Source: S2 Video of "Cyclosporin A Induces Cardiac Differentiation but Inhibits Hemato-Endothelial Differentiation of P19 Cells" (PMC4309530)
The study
The authors ask how cyclosporin A (CsA), an immunosuppressive drug, affects which cell types mouse P19 stem cells become. Cells are grown in suspension as aggregates (embryoid bodies) for 4 days with CsA, DMSO (the usual agent for inducing heart muscle cells from P19), both, or neither, then moved to 6-well plates without the drugs.

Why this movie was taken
It shows the combined treatment, 0.32 µM CsA plus 1% DMSO during the 4 days of embryoid body formation, followed by 12 more days in the plate, so day 16 of differentiation. Companion movies show CsA alone and DMSO alone. It is a single panel of live, unstained cells in transmitted light, filmed on a Nikon inverted microscope with a digital camera; there is no fluorescent marker. No clock or scale bar is visible in the frames provided; the frame interval and magnification are not stated. About half of the 904 frames are repeats.

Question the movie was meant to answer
Do any cells in this culture move on their own at day 16, and if so where, how large is the area, and with what pattern over time?

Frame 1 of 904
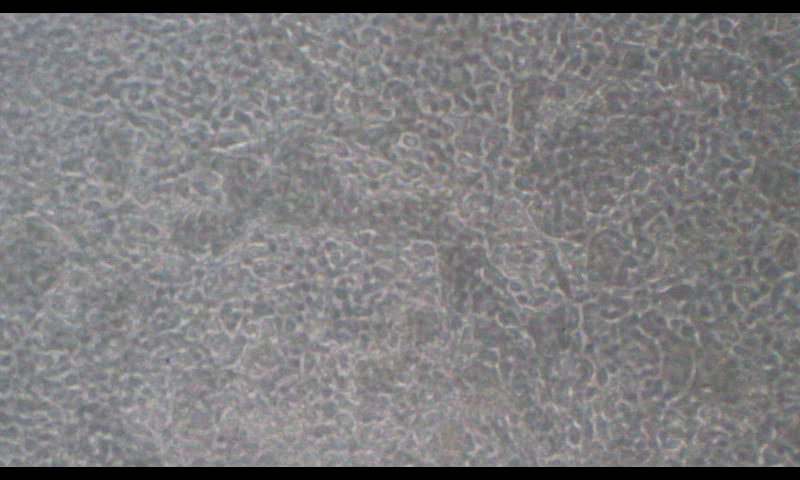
These P19 cells, mouse embryonal carcinoma cells that can form all three germ layers, have had 12 drug-free days to mature after aggregating in CsA plus DMSO. Aggregation with DMSO is known to push some P19 cells through mesoderm toward heart muscle. In mouse ES and iPS cells CsA enlarges the pool of cardiac progenitors, so the combination might yield more muscle. CsA is best known for binding cyclophilin and blocking calcineurin, but another calcineurin inhibitor, FK506, did not reproduce the cardiac effect in ES cells, so the target there is unknown (PMC3043062).

Cardiomyocytes would reveal themselves by beating: pacemaker-like cells depolarise spontaneously, calcium enters and triggers further release from the sarcoplasmic reticulum, sarcomeres shorten, and gap junctions carry the excitation to neighbours. The movie therefore tests for rhythmic, coordinated movement and how far it spreads.

At this moment the cells form a confluent, tightly packed sheet, mostly small and polygonal, their borders made visible by refraction alone. The sheet is not uniform: denser, blurrier patches, including one crossing the close-up, are probably places where cells pile into several layers, perhaps where aggregates settled and spread. Thin, elongated cells or fibre-like edges border some of them. Such thick areas often hold cardiomyocytes in P19 cultures, but shape alone cannot identify them here, and a single still cannot show whether any cell is contracting.

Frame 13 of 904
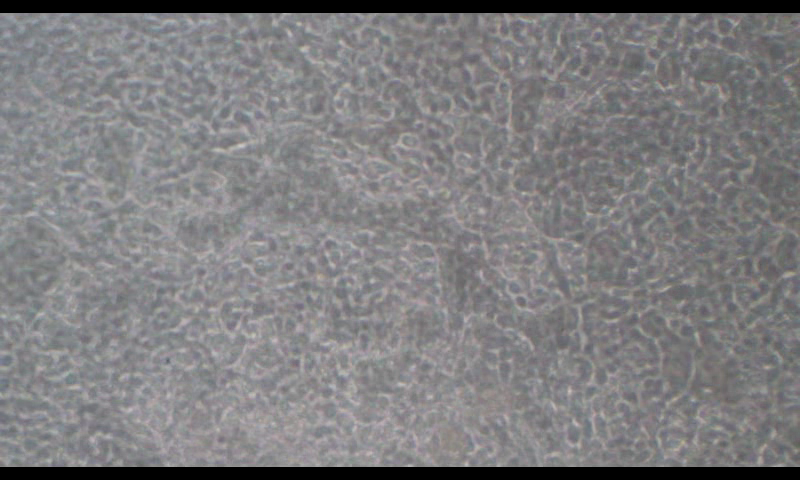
Two places in the sheet have probably twitched, one after the other. First a small thick outer patch, on the other side of the bright elongated edge from the thick band, draws in near frame 7 and is relaxed by frame 11, while the band is still at rest. Then, by frame 13, the thick band changes abruptly: its dark lower lobe pulls in from its edges and loses contrast, its border with the polygonal cells becomes less distinct, and fibre-like edges show more clearly along its other side. The lobe's margin moves several times farther than the bright edge beside it, and the polygonal sheet hardly moves, so this is not a stage shift.

Fast, local shortening is what contracting clusters would produce: the cells thicken and tilt, altering how they refract light, and tug on attached neighbours. Crawling or division would be more gradual. The outer patch moved alone and first, so it was not simply pulled by the band. It might excite the band, or each might run on its own pacemaker; one sequence cannot tell. The band's relaxation back to its earlier shape, then repetition at both sites, would be needed to call this beating.

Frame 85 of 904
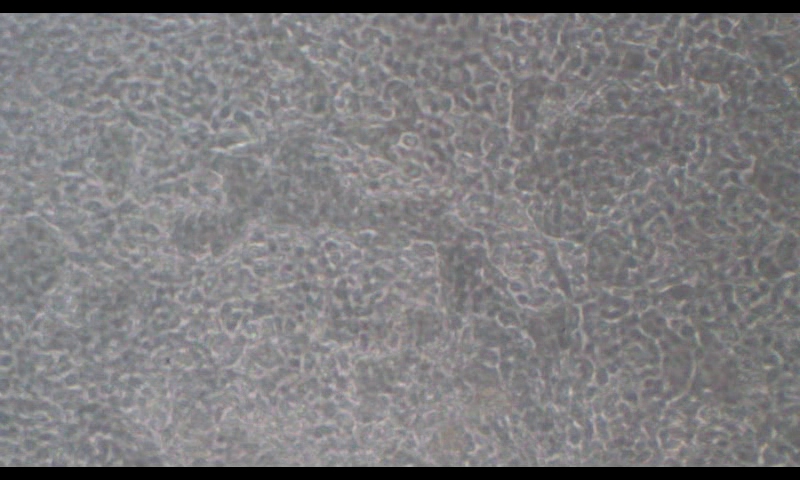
The thick band relaxes and then contracts twice more at the same site, near frames 31 and 75, recovering fully each time, so its cells are beating. The lobe is back to its resting outline by about frame 19 and again by about 37 and 81. Fast shortening with return to the same outline fits cardiomyocytes, in which calcium release drives cross-bridges and SERCA and the exchanger then clear the calcium; calcium itself is not visible here.

The band is not alone. The outer patch beats near frames 29, 49 and 71, about every 20 frames. A far thick area, at the other end of the band, beats near 17, 37, 59 and 77, and a fourth patch, farther out than the outer patch, moves once near 19. These sites shorten at different moments, so they are separate contractile groups and do not just follow one cluster's pull.

The band shortens about 2–4 frames after the outer patch, and the far area another 2–6 frames later, as if excitation passed between them. Yet near frame 49 the outer patch beats, and near 59 the far area beats, with the band still. The band therefore skips a cycle while its neighbours go on, which could mean failed conduction into it or a slower pacemaker of its own.

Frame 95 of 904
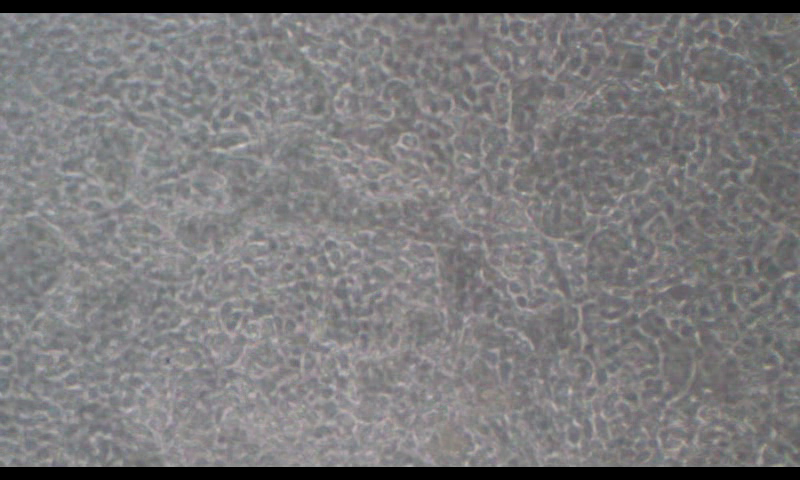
The band contracts again near frame 95, only about 20 frames after its last beat, and once more the outer patch goes first, near frame 91. The dark lobe narrows and pales, its border blurs, and fibre-like edges reappear along its other side. A second dark patch across the polygonal cells narrows and the oblique edges beside it change in the same beat, so the band is probably one continuous strand, with its two ends shortening nearly together.

They may not be exactly together. At frame 93, with the beat half developed, the strand's end beyond the second patch is further into shortening than the lobe. That would fit excitation sweeping along the strand through gap junctions toward the lobe, too fast for this sampling to follow well; different contraction speeds along the strand could look similar.

The far thick area is still at rest at this moment. The strand now tracks the outer patch with a lag of about 4 frames, as it did on the previous beat. This supports some coupling between them, although the outer patch lies nearer the lobe than the end that seems to lead, so a direct path from one to the other is not obvious.

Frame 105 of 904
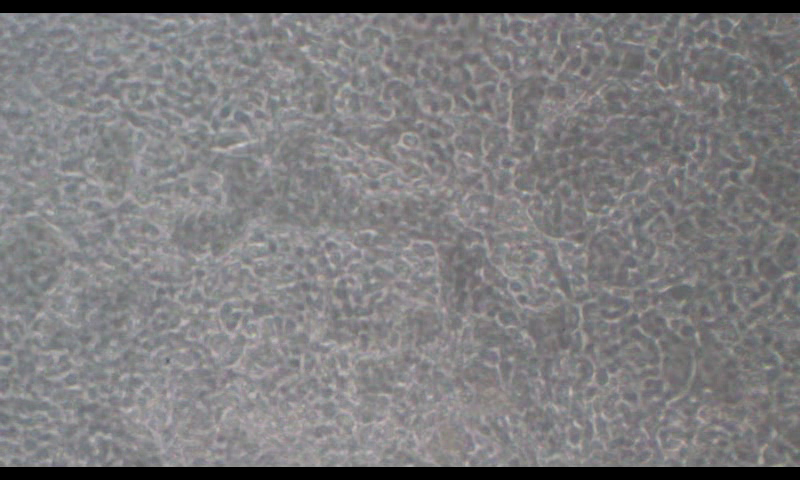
The strand relaxes while the far thick area contracts in its turn, so the two are in opposite phases for a few frames. The dark lobe is mostly recovered by frame 97 and back at rest by about 99, its border with the polygonal cells sharp again, and the second patch widens with it. At frames 97–99 the far area draws inward and its rounded cell outlines smear; it is at rest again by 101. The bright elongated edge, which the strand tugged slightly, returns too.

Passive pulling by the strand cannot explain the far area's movement, because that movement grows as the strand lets go. It more probably contains its own cardiomyocytes, excited a little after the strand. The delay of a few frames is much longer than the lag along the strand itself, so conduction between them is probably slow or passes through few connected cells, although the far area's own pacemaker could produce the same order.

Recovery within four frames fits rapid calcium removal and release of cross-bridges, with stretched neighbours probably adding recoil; neither calcium nor force is visible here.

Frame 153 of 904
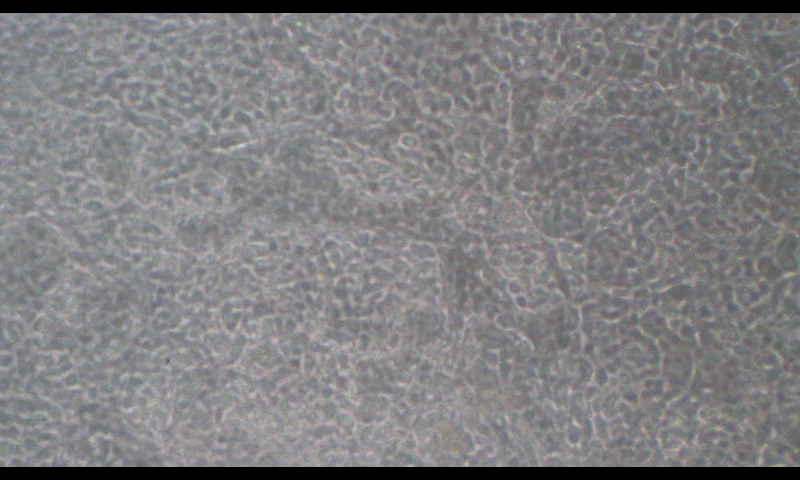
The strand beats twice, near frames 131 and 153, but skips one cycle first, so its rhythm is less regular than its neighbours'. The outer patch beats near 111, 131 and 151, holding its interval of about 20 frames. The strand stays at rest through the first of these and joins the other two, at about the same moment near 131 and about 2 frames later near 151. Each time its lobe and second patch narrow together, and the bright elongated edge moves only slightly.

This is the second time that the strand has dropped out while the outer patch kept beating. A strand that is still recovering from its last excitation, or poorly connected to whatever drives it, would fail in this way. Alternatively, a slower pacemaker within it may only sometimes be captured.

The far thick area beats near 129, with the strand, and again near 145, when the strand is at rest. That second beat is its own, so it does not need the strand to trigger it and probably has pacemaker activity of its own. Spontaneous firing at several sites is expected of immature cardiomyocytes; which site leads is not settled.

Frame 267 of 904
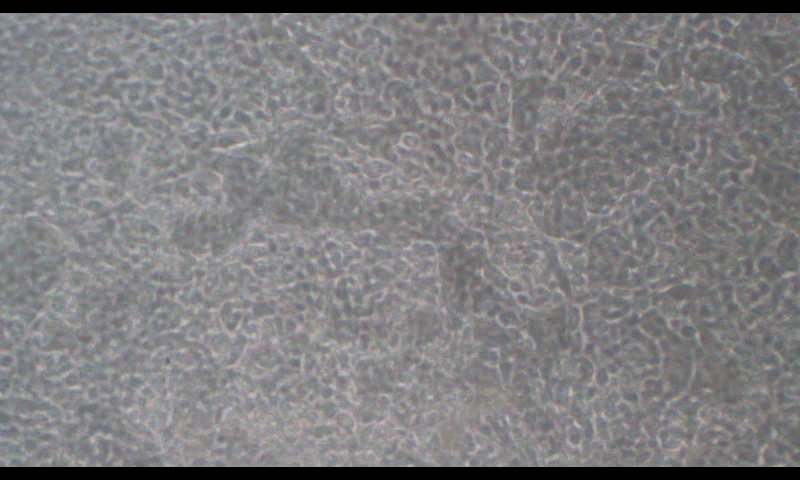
The strand beats four more times, near frames 177, 209, 227 and 251, so its activity is sustained and uneven, with gaps of about 24, 32, 18 and 24 frames. Each time the lobe and second patch narrow together and recover within about four frames. At rest a blurred, thick band runs between them, which supports a single continuous strand.

The outer patch keeps nearer to a steady beat, near 171, 193, 211, 227, 249 and 267. Every strand beat falls close to one of these, but the beats near 193 and 267 bring no response from the strand. From 211 to 249 the strand goes from slightly leading the outer patch to trailing it by about 4 frames, and then misses the next. Lengthening delay followed by a dropped beat is what failing conduction would give, though two pacemakers of slightly different speed would drift apart in the same way.

The far thick area beats near 159, 179, 197, 215, 231 and 255, usually 2–6 frames after the strand but near 197 without it. The outermost patch moves near 203 and 241. Most polygonal cells barely move, so the active tissue is several local groups within a quiet sheet.

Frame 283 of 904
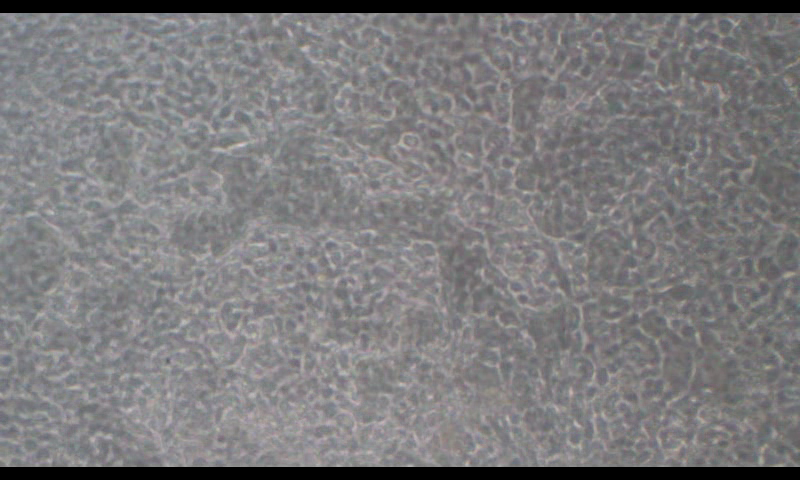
The strand rests here while the far thick area contracts by itself, near frame 281. Its cell borders smear and draw inward and have nearly recovered by 283, yet the dark lobe and the outer patch do not move; the second patch, which lies nearer, is only tugged slightly. The far area therefore can beat without the strand, as it appeared to do near 145 and 197.

An independent beat means that some cells there reached threshold on their own or were excited by a route that bypasses the strand. It also means that this excitation did not travel into the strand, even though the strand looked fully relaxed. Coupling between them is thus weak or works better in one direction. In other cultures, cardiomyocyte groups joined through fibroblasts conduct slowly and lose and regain synchrony (PMC3123623). Non-muscle cells between these groups might act in the same way, but neither junctions nor voltage can be seen.

The outer patch has just finished its beat near 267, to which the strand did not respond. The strand's rest since about 251 is therefore a pause in the strand alone.

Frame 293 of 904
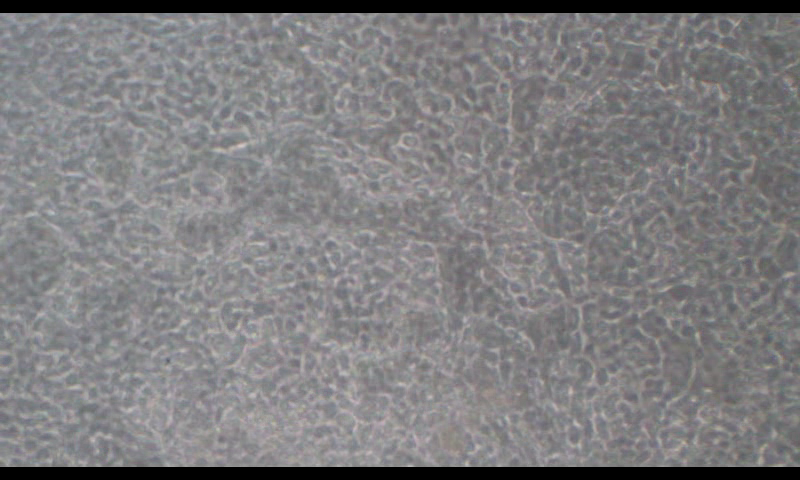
The strand ends its pause and contracts at frame 293, again just after the outer patch, which beats near 289. The dark lobe keeps its relaxed outline through 291, then pales, thins and loses its sharp border with the polygonal cells, and the second patch narrows in the same step. The outermost patch also moves near 289. The far thick area, which has just finished its own beat, stays at rest as the strand shortens.

About 42 frames separate this contraction from the strand's previous one, roughly two cycles of the outer patch. The strand therefore missed one cycle and caught the next, which fits a group driven, or at least timed, by something beating about every 20 frames. The outer patch is the best visible candidate, but a source outside the field that reaches both would look the same.

The fibre-like edges along the strand straighten as it shortens, probably because contracting cells pull on attached neighbours. Movement spreads a short way into the sheet and fades, so the strand's cells do the shortening and the sheet around them is mostly dragged.

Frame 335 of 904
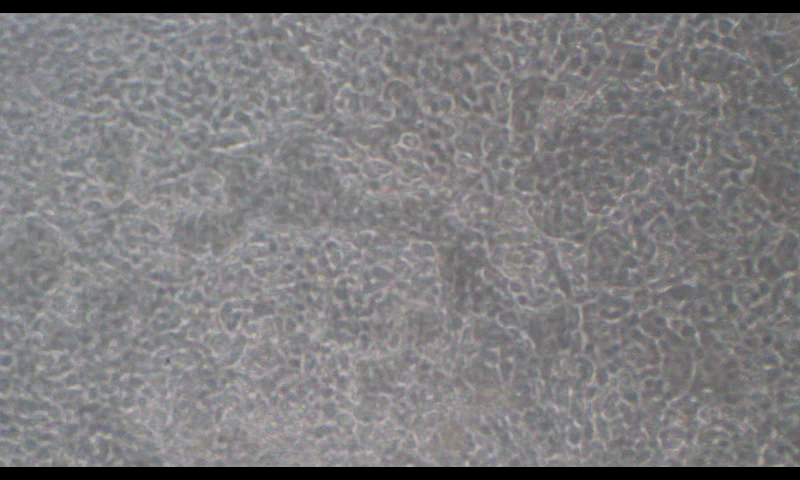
The strand relaxes and beats twice more, near frames 309 and 333, so it is following almost every cycle again. Its lobe is at rest by 297, contracts fully at 309, recovers, shortens again at 331–333 and is largely relaxed by 335. The gaps, about 16 and 22–24 frames, are close to those of the outer patch, which beats near 309 and 329: the first time together with the strand, the second about 2 frames ahead.

The far thick area follows the strand, near 297 and again near 311. This repeated order, strand first and far area a few frames later, suggests that excitation can pass from one to the other when both are ready. The outermost patch moves near 321, between the beats of the others, so it keeps its own slower time.

The midway frames again show the strand's far end slightly ahead of the lobe, most clearly at 331. In cardiomyocytes the early part of each such cycle is calcium release and shortening, and the longer rest is calcium clearance and slow return to threshold, probably here too. The curved edges along the lobe persist at rest, so they are probably aligned cells or fibres that contraction makes plainer.

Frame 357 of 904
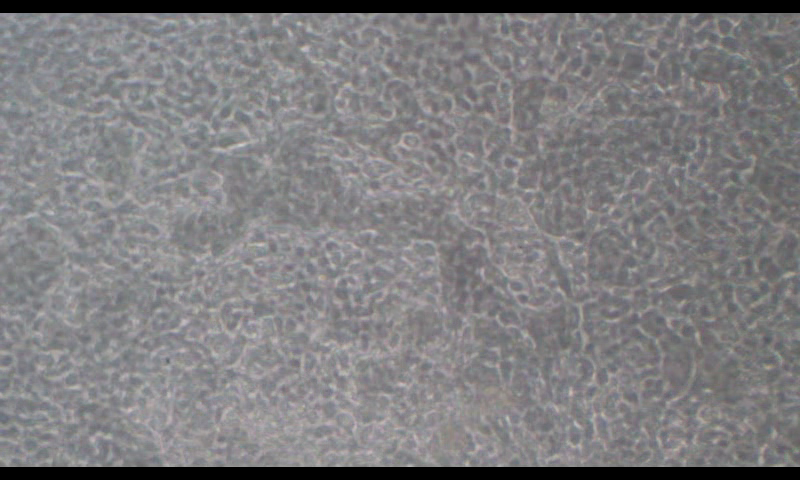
The strand falls silent while its neighbours keep beating. It finishes relaxing by about frame 339 and then holds its resting outline to 357, with the dark lobe broad and sharply bordered. The outer patch beats near 349, and this time no strand contraction follows.

The far thick area contracts near 337, just after the strand's last beat, and again at 357, when the strand is at rest. At 357 its rounded cell outlines smear into oblique lines, its bright oblique edge shifts, and surrounding cells are drawn toward a centre inside it. That inward convergence, with no movement in the lobe, shows that the area shortens by itself and is not being pulled. The outermost patch also contracts near 355–357.

Three groups are therefore active without the strand, so the tissue is not one network beating as a unit. The strand may be refractory or below threshold for whatever normally triggers it. Since all its parts stop together and later parts of earlier beats were shared, the strand itself is probably well connected inside, and the weak links lie between groups.

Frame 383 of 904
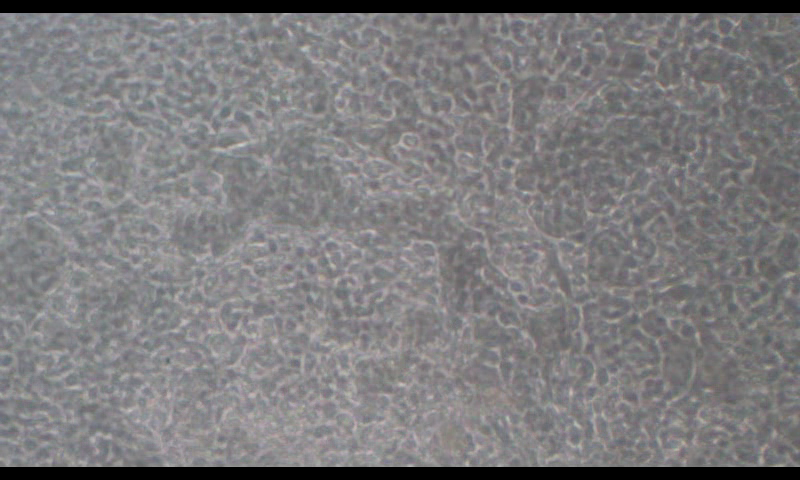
The far thick area relaxes and then beats again near frame 379, still without the strand, whose pause continues through the whole interval. The area's smeared borders become rounded again by about 361, and by 383 it has also recovered from the second contraction. Its last two beats are about 22 frames apart, close to its usual pace, so loss of the strand's input has not stopped it. This makes its own pacemaking very likely.

The outer patch beats near 369 and again fails to bring the strand with it, the second failure in a row. The dark lobe keeps its resting outline, and the bright elongated edge stays put.

The strand has now been quiet for about 50 frames, its longest rest so far. Beating cells derived from P19 in other work have sloping diastolic potentials like sinoatrial cells (PMC7096375), so a pause could mean that this slope is too shallow in the strand to reach threshold quickly. It could equally mean that excitation from outside is blocked. Neither voltage nor calcium is visible, so the two cannot be separated, but relaxed outlines rule out a strand held in contraction.

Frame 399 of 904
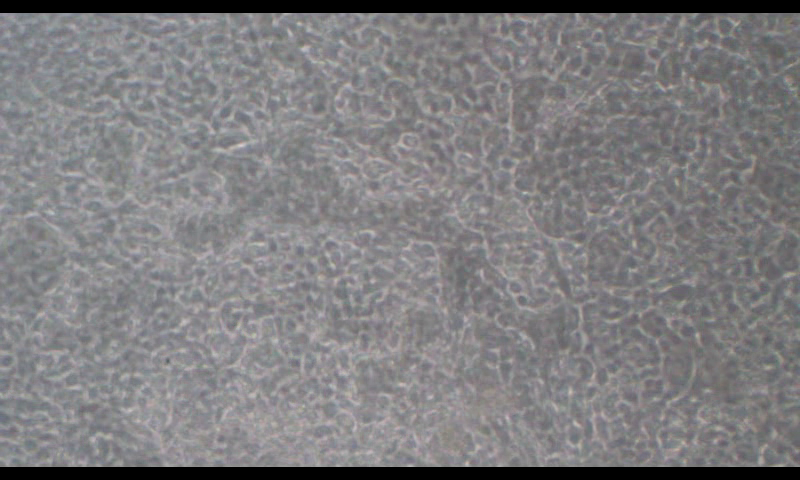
The strand resumes, contracting near frames 387–389 and starting a second shortening by 399, an unusually close pair. The dark lobe pales, loses its sharp border and is restored by about 393, then pales again. The first shortening looks weaker than usual in every part of the strand, as an incomplete beat would, though its peak may lie between samples.

The outer patch moves with the first beat, near 387, but is still at rest at 399 when the strand has begun its second. The strand can therefore start without it, so the outer patch cannot be the only trigger. The strand's end beyond the second patch is again further along than the lobe at both 387 and 399, so the early beat probably arises toward that end. The far thick area stays at rest during both shortenings and contracts between them, near 393, a few frames after the first.

An early extra beat after a long pause is one explanation. However, the far area's interval is also short here, about 14 frames, and missing camera frames would shorten every group's interval together and hide a peak. The pair is therefore weaker evidence for irregular pacemaking than the long pause before it.

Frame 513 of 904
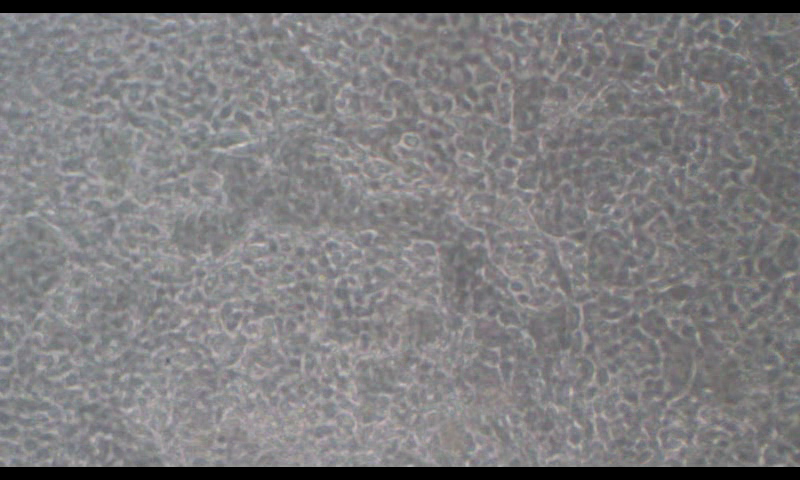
The strand completes its close second beat near frame 401 and contracts again near 425, 473 and 493, recovering each time, so the pair did not leave it shortened. Between 425 and 473 it rests for about 48 frames, while the outer patch beats near 441 and 457 without it. The groups of beats separated by pauses are becoming a pattern: the strand joins several cycles, drops one or two, and joins again.

The outer patch continues near 401, 423, 441, 457, 473, 493 and 513. The far thick area beats near 407, 429, 453, 477, 493 and 513, usually following the strand but near 453 without it. The outermost patch moves near 401 and 445. At 513 both the outer patch and the far area are shortened, with the strand between them still relaxed.

Grouped beating of this kind is known where heart tissue conducts intermittently, passing some impulses and blocking others. It would also arise if a slower oscillator in the strand were captured only at certain phases. In either case the strand's cells remain able to shorten fully after each pause, so excitation is missing in the pauses, not contractile strength.

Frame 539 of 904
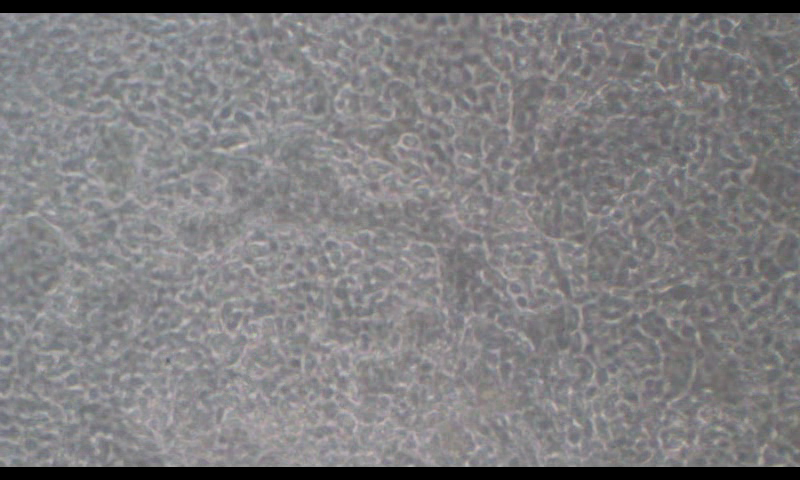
The strand beats at frame 517 and again at 539, about 22 frames apart, in step with the outer patch. Both are full contractions: the dark lobe pales and thins, its border with the polygonal cells blurs, and the second patch narrows with the pouch-like group beside it. After the first, the lobe is at rest again by about 521–523 and stays so until 537.

The outer patch precedes the strand by about 4 frames both times, near 513 and 535. At 493 the two had moved together, so the delay has lengthened and then held steady. A stable order over successive beats supports real coupling, whether directly or through a source that reaches both.

The far thick area goes before the strand near 513, then beats again near 527 in the strand's rest. It is therefore out of step with the strand here, which it usually follows, and its interval of about 14 frames is short. An early beat may have reset it, or its own pacemaker may have run ahead. The strand's timing was not disturbed by these beats, which again suggests that excitation does not readily pass from the far area into the strand.

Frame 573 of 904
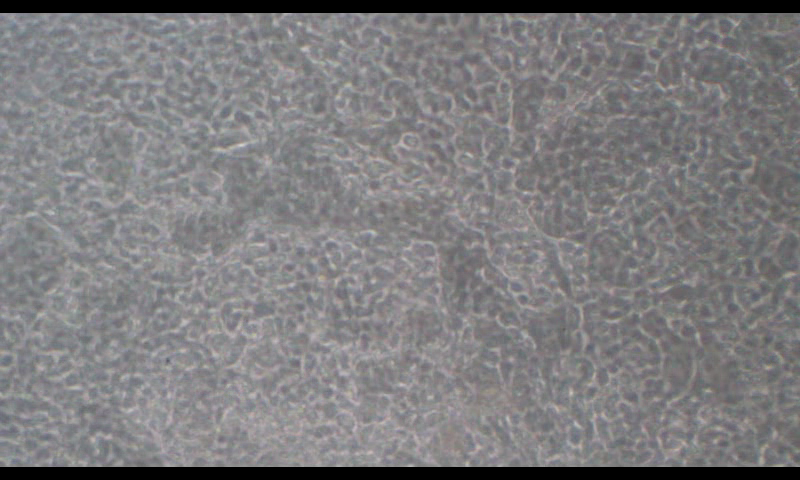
The strand recovers from its last contraction and beats once more near frames 561–563, completing a run of five fairly even beats. Its lobe is relaxed by 543, holds its resting outline, pales and narrows fully, and is broad again by 567. Since 473 its gaps have been about 20, 24, 22 and 22 frames, the steadiest stretch so far.

The outer patch beats near 557, about 4 frames earlier. Across this run its lead over the strand has grown from nothing to between 4 and 5 frames. The strand is thus cycling slightly more slowly than the outer patch. Conduction that tires with each impulse would do this, and so would two loosely linked pacemakers, one a little slower.

The far thick area contracts near 545 and 567, each time about 4–6 frames after the strand, just as the strand is relaxing. It has returned to following the strand after beating out of step before. Local groups can therefore fall in and out of step within a few cycles, as partly coupled cardiomyocytes do elsewhere (PMC3123623). The bright elongated edge moves only slightly with each strand beat.

